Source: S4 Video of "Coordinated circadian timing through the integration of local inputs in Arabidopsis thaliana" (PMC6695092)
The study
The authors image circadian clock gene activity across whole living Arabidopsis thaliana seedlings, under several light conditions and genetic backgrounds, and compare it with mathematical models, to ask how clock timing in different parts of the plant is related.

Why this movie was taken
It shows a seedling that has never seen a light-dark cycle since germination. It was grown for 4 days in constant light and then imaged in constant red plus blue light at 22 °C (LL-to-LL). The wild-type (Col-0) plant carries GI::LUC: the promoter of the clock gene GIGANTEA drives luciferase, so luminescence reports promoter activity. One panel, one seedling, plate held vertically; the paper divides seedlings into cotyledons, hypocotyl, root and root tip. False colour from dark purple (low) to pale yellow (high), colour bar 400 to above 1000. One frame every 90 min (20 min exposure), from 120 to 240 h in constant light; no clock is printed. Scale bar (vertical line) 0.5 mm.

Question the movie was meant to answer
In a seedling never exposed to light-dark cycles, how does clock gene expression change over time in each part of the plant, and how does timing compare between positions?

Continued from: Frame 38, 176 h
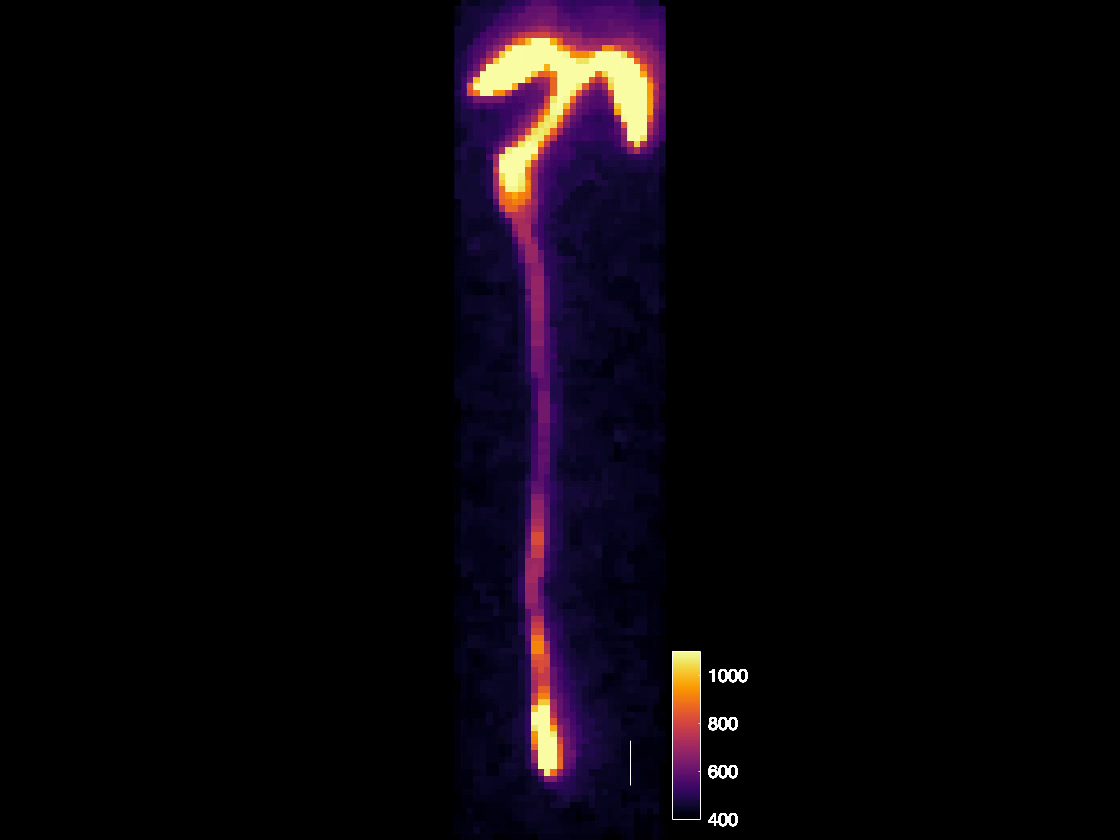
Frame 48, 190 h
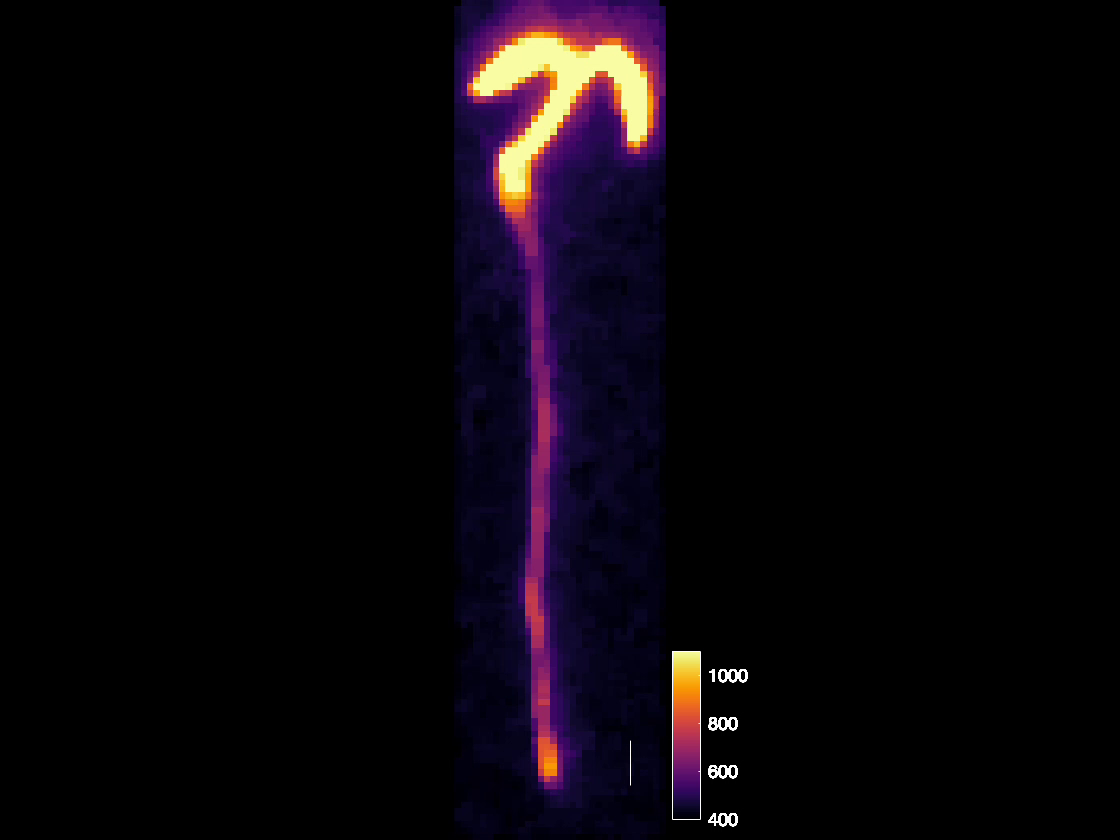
The root-tip clocks complete another GI peak, and their wave reaches the fading crest of the middle root before the promoter shuts down. The zone above 1000 lengthens from about 0.8 to 1.6 mm between 176 and 178 h, reaching about 2.2 mm by 183 h while the tip barely grows. The cells at the meeting point rise to about 900, so phases there are close together. Shutdown first appears 0.5–0.8 mm behind the tip, leaving patches by 186 h. By 190 h the tip is at about 900 and cells behind it at 650–720, presumably repressed again.

Cells about 2 mm behind the tip decline last, at about 750. Allowing for growth, they are probably the same cells that shut down last at 159 h, so lateness here belongs to a position along the mature root.

The upper root dims as a weak crest (about 720) reaches 4 mm behind the tip. The hypocotyl, lowest near 177–180 h when the tip was at its peak, regains saturation by about 186 h while the tip falls, and the cotyledons' scattered glow rises with it. Shoot and tip clocks are thus clearly out of phase. Coupling remains unproven.

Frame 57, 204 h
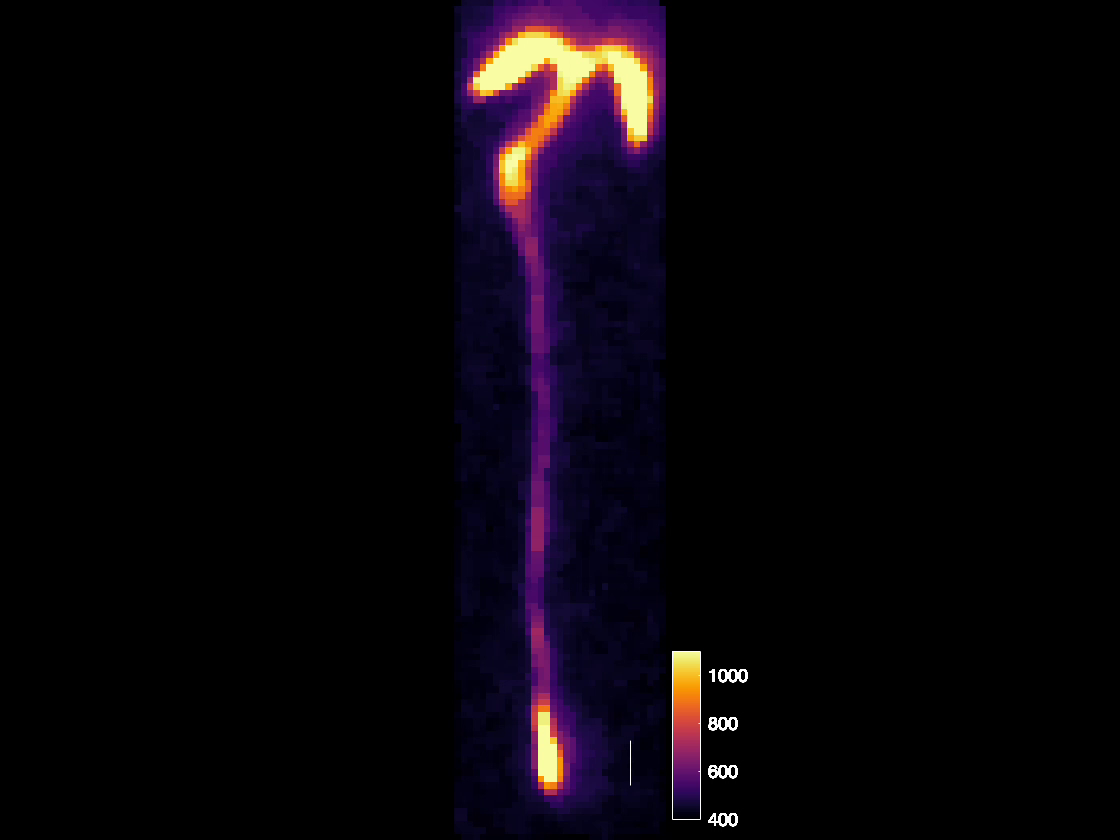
The root-tip clocks reach their trough near 190–193 h, about 25 h after the last, then switch GI back on, presumably as CCA1/LHY repression lifts. The zone above 1000 grows from almost nothing at 195 h to about 0.8 mm by 204 h, while the root grows under 0.1 mm. Cells 0.9–1.5 mm back bottom out near 550 around 198–200 h before rising, so activation again spreads shootward through mature cells.

The middle root's crest moves about 1 mm rootward, then stalls about 3 mm behind the tip. Allowing for growth, these are probably about the same cells as in the 138 h late band, favouring a position-dependent phase. Its crest has weakened from 900–1000 to about 670 while the tip stays strong; drifting phases among its cells or falling expression could explain that.

The hypocotyl falls from saturation to about 900 as the tip rises, reinforcing their opposite phases. Coupling remains untested.

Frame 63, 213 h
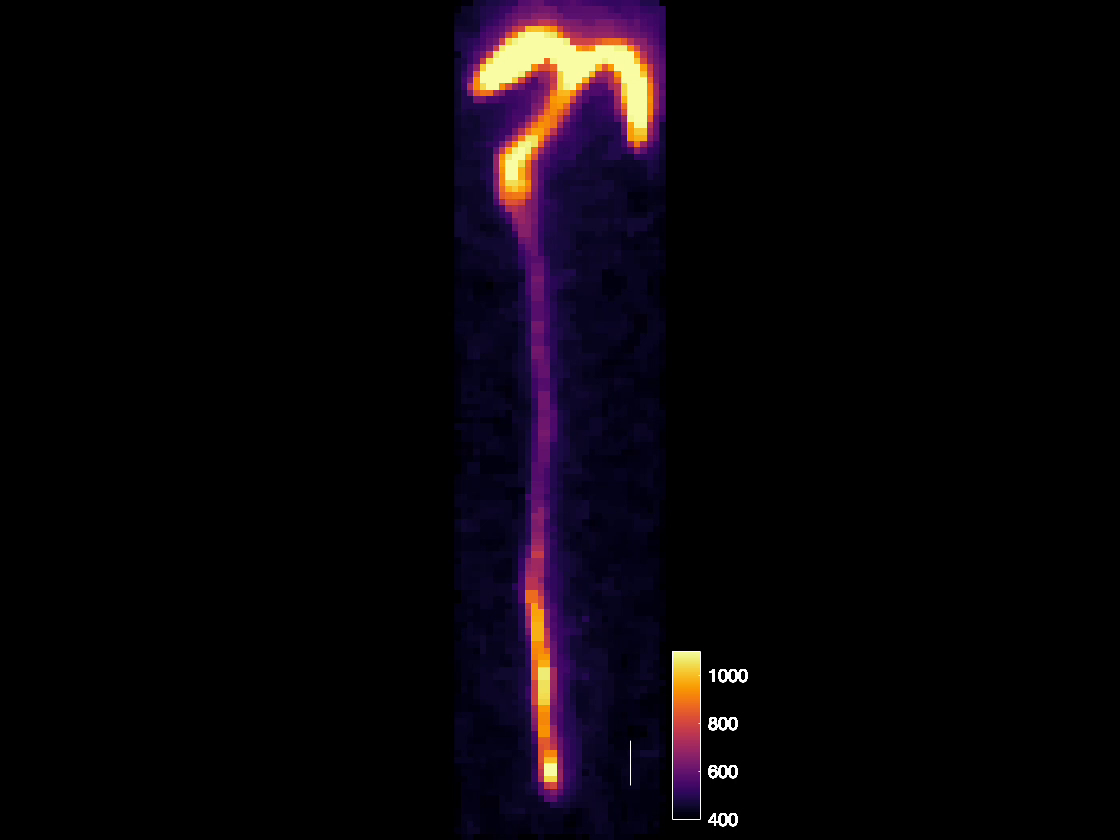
The root-tip clocks pass through another GI peak, and activation sweeps shootward through cells that stay in place. The edge of expression above 800 moves from about 1 to 2.2 mm behind the tip in 9 h with no detectable root growth, so CCA1/LHY repression is presumably lifting cell by cell along mature tissue. The dim cells between the two waves rise from about 550 to 700–850, joining the tip's wave to the middle root's weak crest, whose shootward side fades to about 620. The sweep is slowing: activation takes about 9 h to go from 0.4 to 1.4 mm behind the tip, against about 6 h in the previous cycle and 4–5 h in the one before. The mature cells thus fall further behind the tip each cycle, as expected if the tip's clocks run faster.

Shutdown again starts behind the tip: a dip appears about 0.4–0.6 mm back at 212 h, roughly 26 h after the last such break-up. By 213 h the tip keeps only a small peak, while cells 1.0–1.4 mm back remain above 1000, in a later phase.

The hypocotyl dims to about 890 by 206–210 h, then recovers as the tip falls, keeping the two out of phase. Whether neighbouring cells are coupled remains open.

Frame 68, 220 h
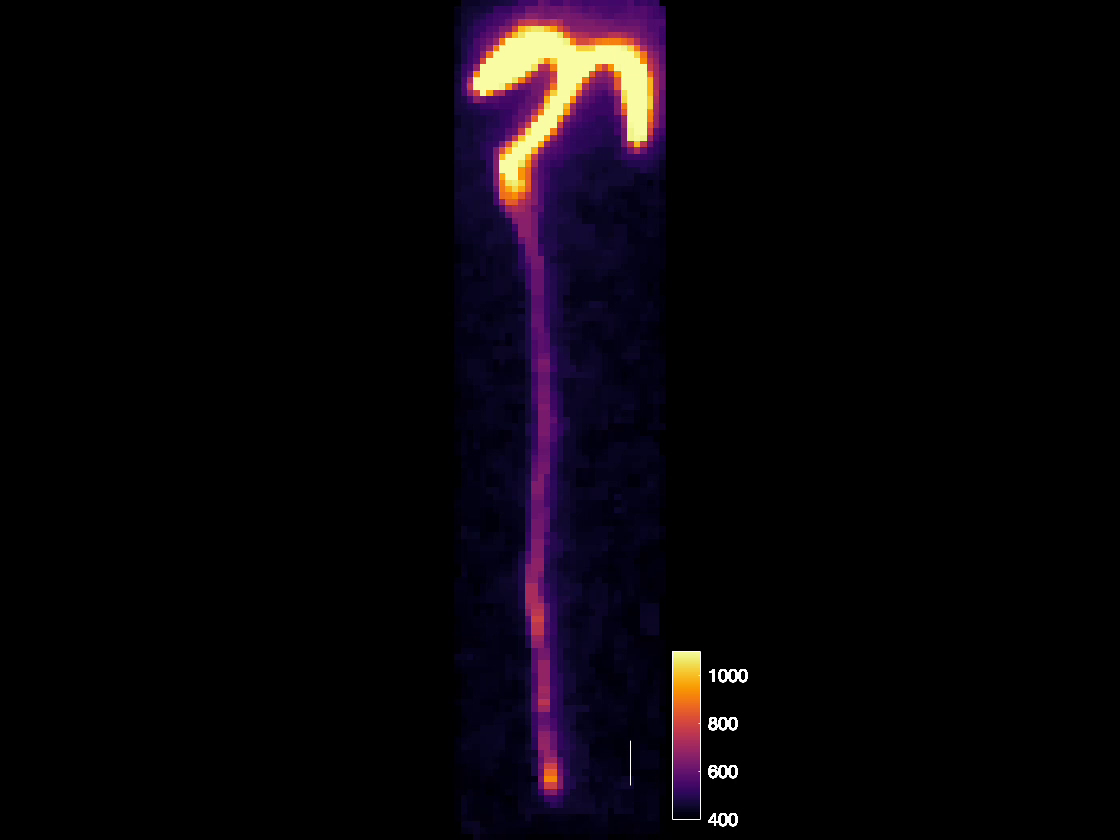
The root-tip clocks are in the shutdown half of their cycle, and the GI decline now sweeps shootward through nearly stationary cells. Cells 0.6–1.0 mm behind the tip drop first, from about 930 to 720 by 216 h and 620–650 by 219–220 h. Cells 1.0–1.4 mm back follow, from above 1000 to about 700. Cells 1.8–2.1 mm back hold near 950 until 216 h, then reach about 770, so they, rather than the 1.0–1.4 mm cells, are the latest. The root grows less than 0.1 mm, so GI is presumably being repressed cell by cell. These late cells sit close to the late band of 190 h, supporting a position-dependent phase. The tip falls only to about 900, perhaps because meristem expression is high.

The hypocotyl rises along its length from about 900 to saturation by 216–218 h, and the cotyledons' scattered glow is also near a crest, again opposite to the root tip. The upper-middle root stays weak, at 600–650. Periods differ along the root; coupling between the cells remains possible but untested.

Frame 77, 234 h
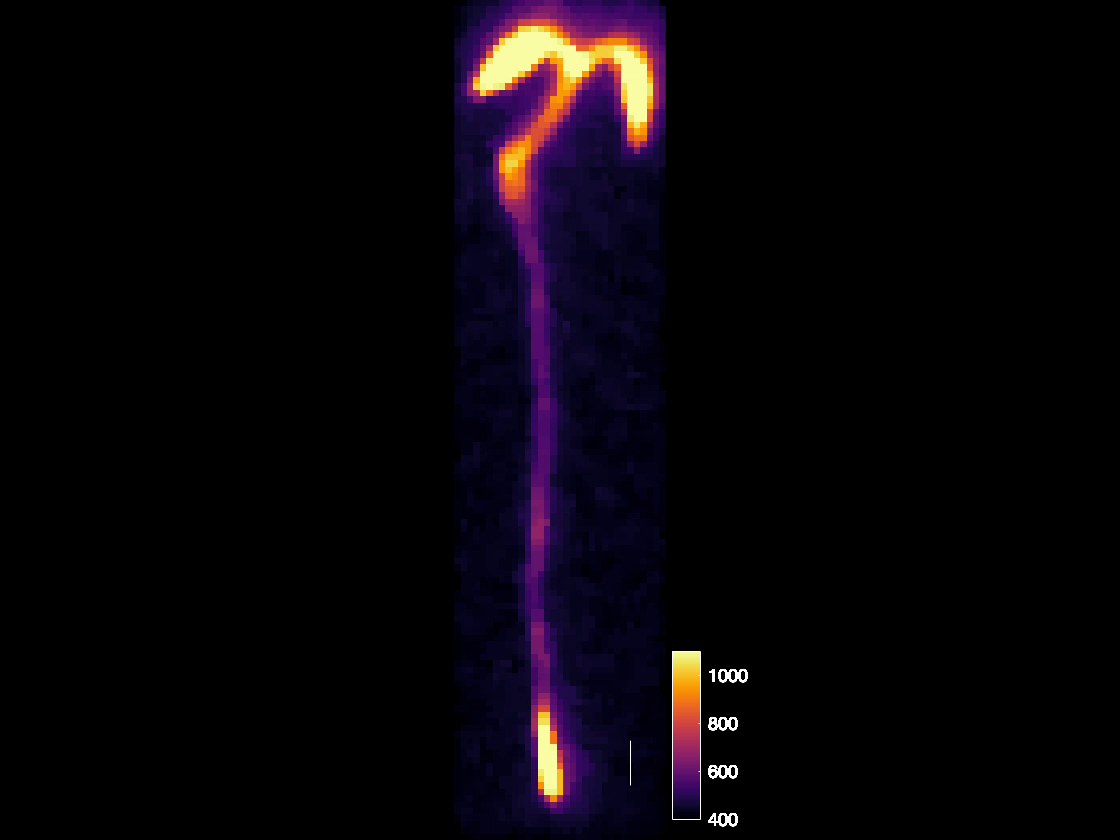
The root-tip clocks leave their trough near 220 h and switch GI on again, with CCA1/LHY repression presumably lifting later in cells farther back. The tip passes 1000 by 225 h. Cells 0.6–1.0 mm behind it rise from about 650 to 750–800 by 228 h and pass 1000 by 234 h, while the root grows less than 0.1 mm. Cells 1.1–1.5 mm back instead bottom out near 550 at 228–231 h and have barely begun to recover. The tip's last three cycles average about 26 h.

The late cells 1.8–2.1 mm back are finally shut down, from about 770 to 600. The middle root's faint crest (about 680) is again about 3 mm behind the tip, as at 204 h, supporting position-dependent phase with much weaker amplitude.

The hypocotyl falls from saturation to about 850, and one cotyledon's petiole and tip dip below saturation, so part of that cotyledon is declining too. Shoot and tip thus stay out of phase without any prior light-dark cycles; coupling remains untested.

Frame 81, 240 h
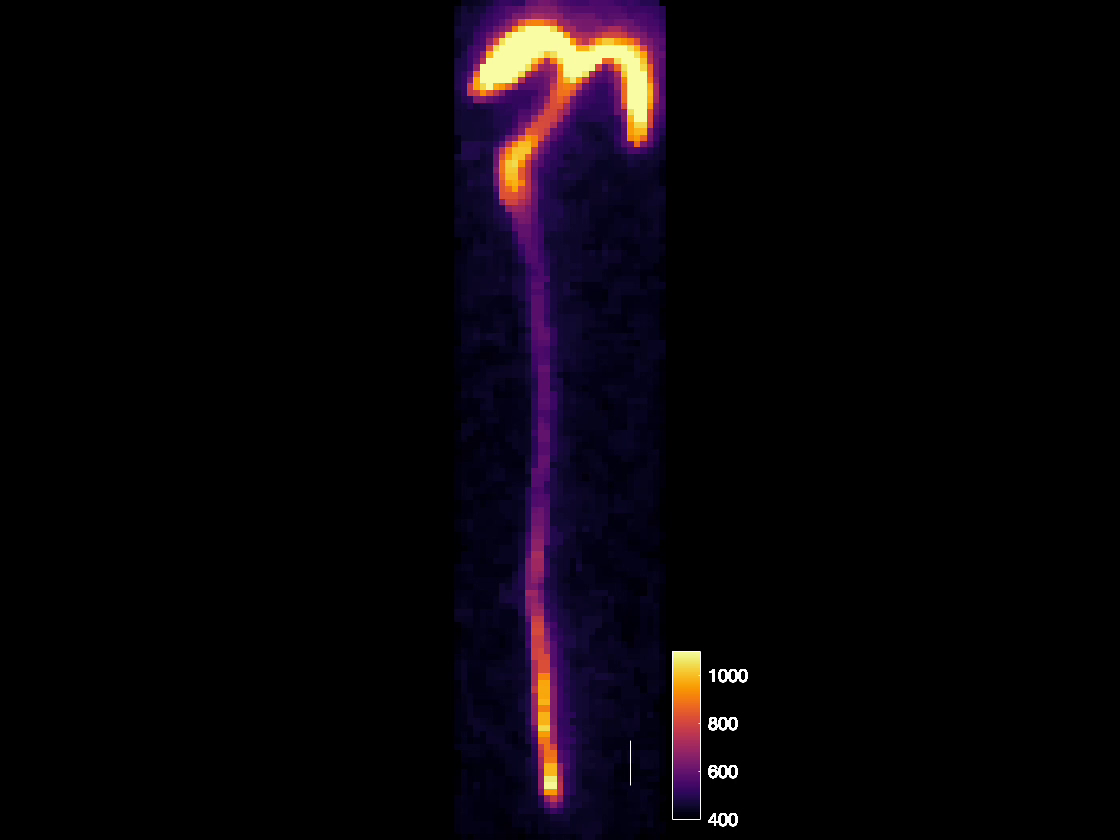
The root-tip clocks pass another GI peak and start shutting down, while activation still sweeps shootward through mature cells. Cells 1.1–1.5 mm behind the tip climb from about 600 to 950–1000 in 6 h, and those 1.6–2.1 mm back reach 750–820, while the root grows less than 0.1 mm. Activation needed about 12 h to go from 0.4 to 1.4 mm behind the tip, against 4–5 h three cycles earlier, so these cells lag the tip by more each cycle. As this wave fills the former dim stretch, the middle root's faint crest (about 690) shifts rootward to about 2.7 mm, so the waves meet again.

Shutdown, presumably by returning repressors, again begins behind the tip: a dip appears near 0.6 mm at 236–238 h, about 25 h after the 212 h break-up. By 240 h only a small spot at the tip exceeds 1000. The hypocotyl bottoms out near 800, its base perhaps recovering.

Repeating waves and shoot–tip phase differences thus persist without any light-dark cycles. The lengthening lag shows that tip and mature root run at different periods, but the movie cannot show whether cells are also coupled. In the group's models, fast shoot and tip clocks, a slower root and local coupling together reproduce such waves (PMC8935279).

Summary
Each cell's clock turns the GIGANTEA promoter on and off about daily. CCA1/LHY repression lifts to allow the rise, and later repressors such as the evening complex end it (known from other work; only GI output is seen here). With no light-dark cycles, this seedling's organs stayed rhythmic for five days, but out of step. The middle root peaked first at about 126–129 h, and its crest moved rootward, returning about every 29–30 h. The root tip ran faster: it passed troughs near 142, 167, 192 and 219 h, a period of about 25–27 h. After each trough, GI rose first at the tip and then in mature, stationary cells farther back. This wave repeatedly met the middle root's crest 2–3 mm behind the tip (147, 176–183, 213 and 240 h). It also slowed: activation took 4–5 h to go from 0.4 to 1.4 mm behind the tip in the first cycle and about 12 h in the last. The middle root's rhythm weakened, while the tip's stayed strong. The shoot ran roughly opposite to the tip. The hypocotyl was low near 177–180 h, 206–210 h and again by 240 h, and high at 216–218 h. The glow scattered from the saturated cotyledons crested near 142, 167, 195 and 220 h, when the tip was low.

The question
Largely answered for the root. GI expression cycles without any light-dark history, and timing differs consistently by position. Shootward waves leave the tip (141–153, 167–183, 200–213 and 225–240 h), a rootward wave runs through the middle root (124–132 and 153–165 h), and the two meet. Spatial order therefore does not need prior light-dark cycles, and periods differ along the root. The shoot is less certain: the cotyledons stay almost entirely saturated, so their timing rests on scattered glow, and the hypocotyl is readable only in its troughs. One seedling gives no measure of variability, and the movie cannot show whether the cells are also coupled. In the group's models, period differences plus local coupling generate such waves (PMC8935279).

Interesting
1. The middle root's crest weakens from 900–1000 (138 h) to about 690 (240 h), while the tip still exceeds 1000. Its cells may be drifting apart, damping individually or losing expression with age. In earlier single-cell CCA1 imaging the root's mean rhythm damped while individual cells kept stable amplitudes (PMC5988422), which favours drift. The weakening here is clear, the cause untested. Single-cell imaging with a constitutive luciferase control would separate these.

2. GI rises first at the tip, yet shutdown repeatedly appears first 0.4–0.8 mm behind it (186, 212 and 236–238 h; about 1.3 mm at 156 h). Meristem cells may have a broader GI peak, or simply a higher baseline that hides their decline. Moderately sure of the pattern. Unsaturated imaging of several clock reporters, aligned to root zones, would test it.

3. The root grows only about 1.2 mm in five days, mostly early, far slower than is usual for Arabidopsis, yet tip rhythms persist. Tip waves may therefore not need rapid growth. Growth measurement is fairly secure; its cause (light on roots, luciferin or medium) is a guess. Comparing shaded or luciferin-free roots, and blocking division, would test this.

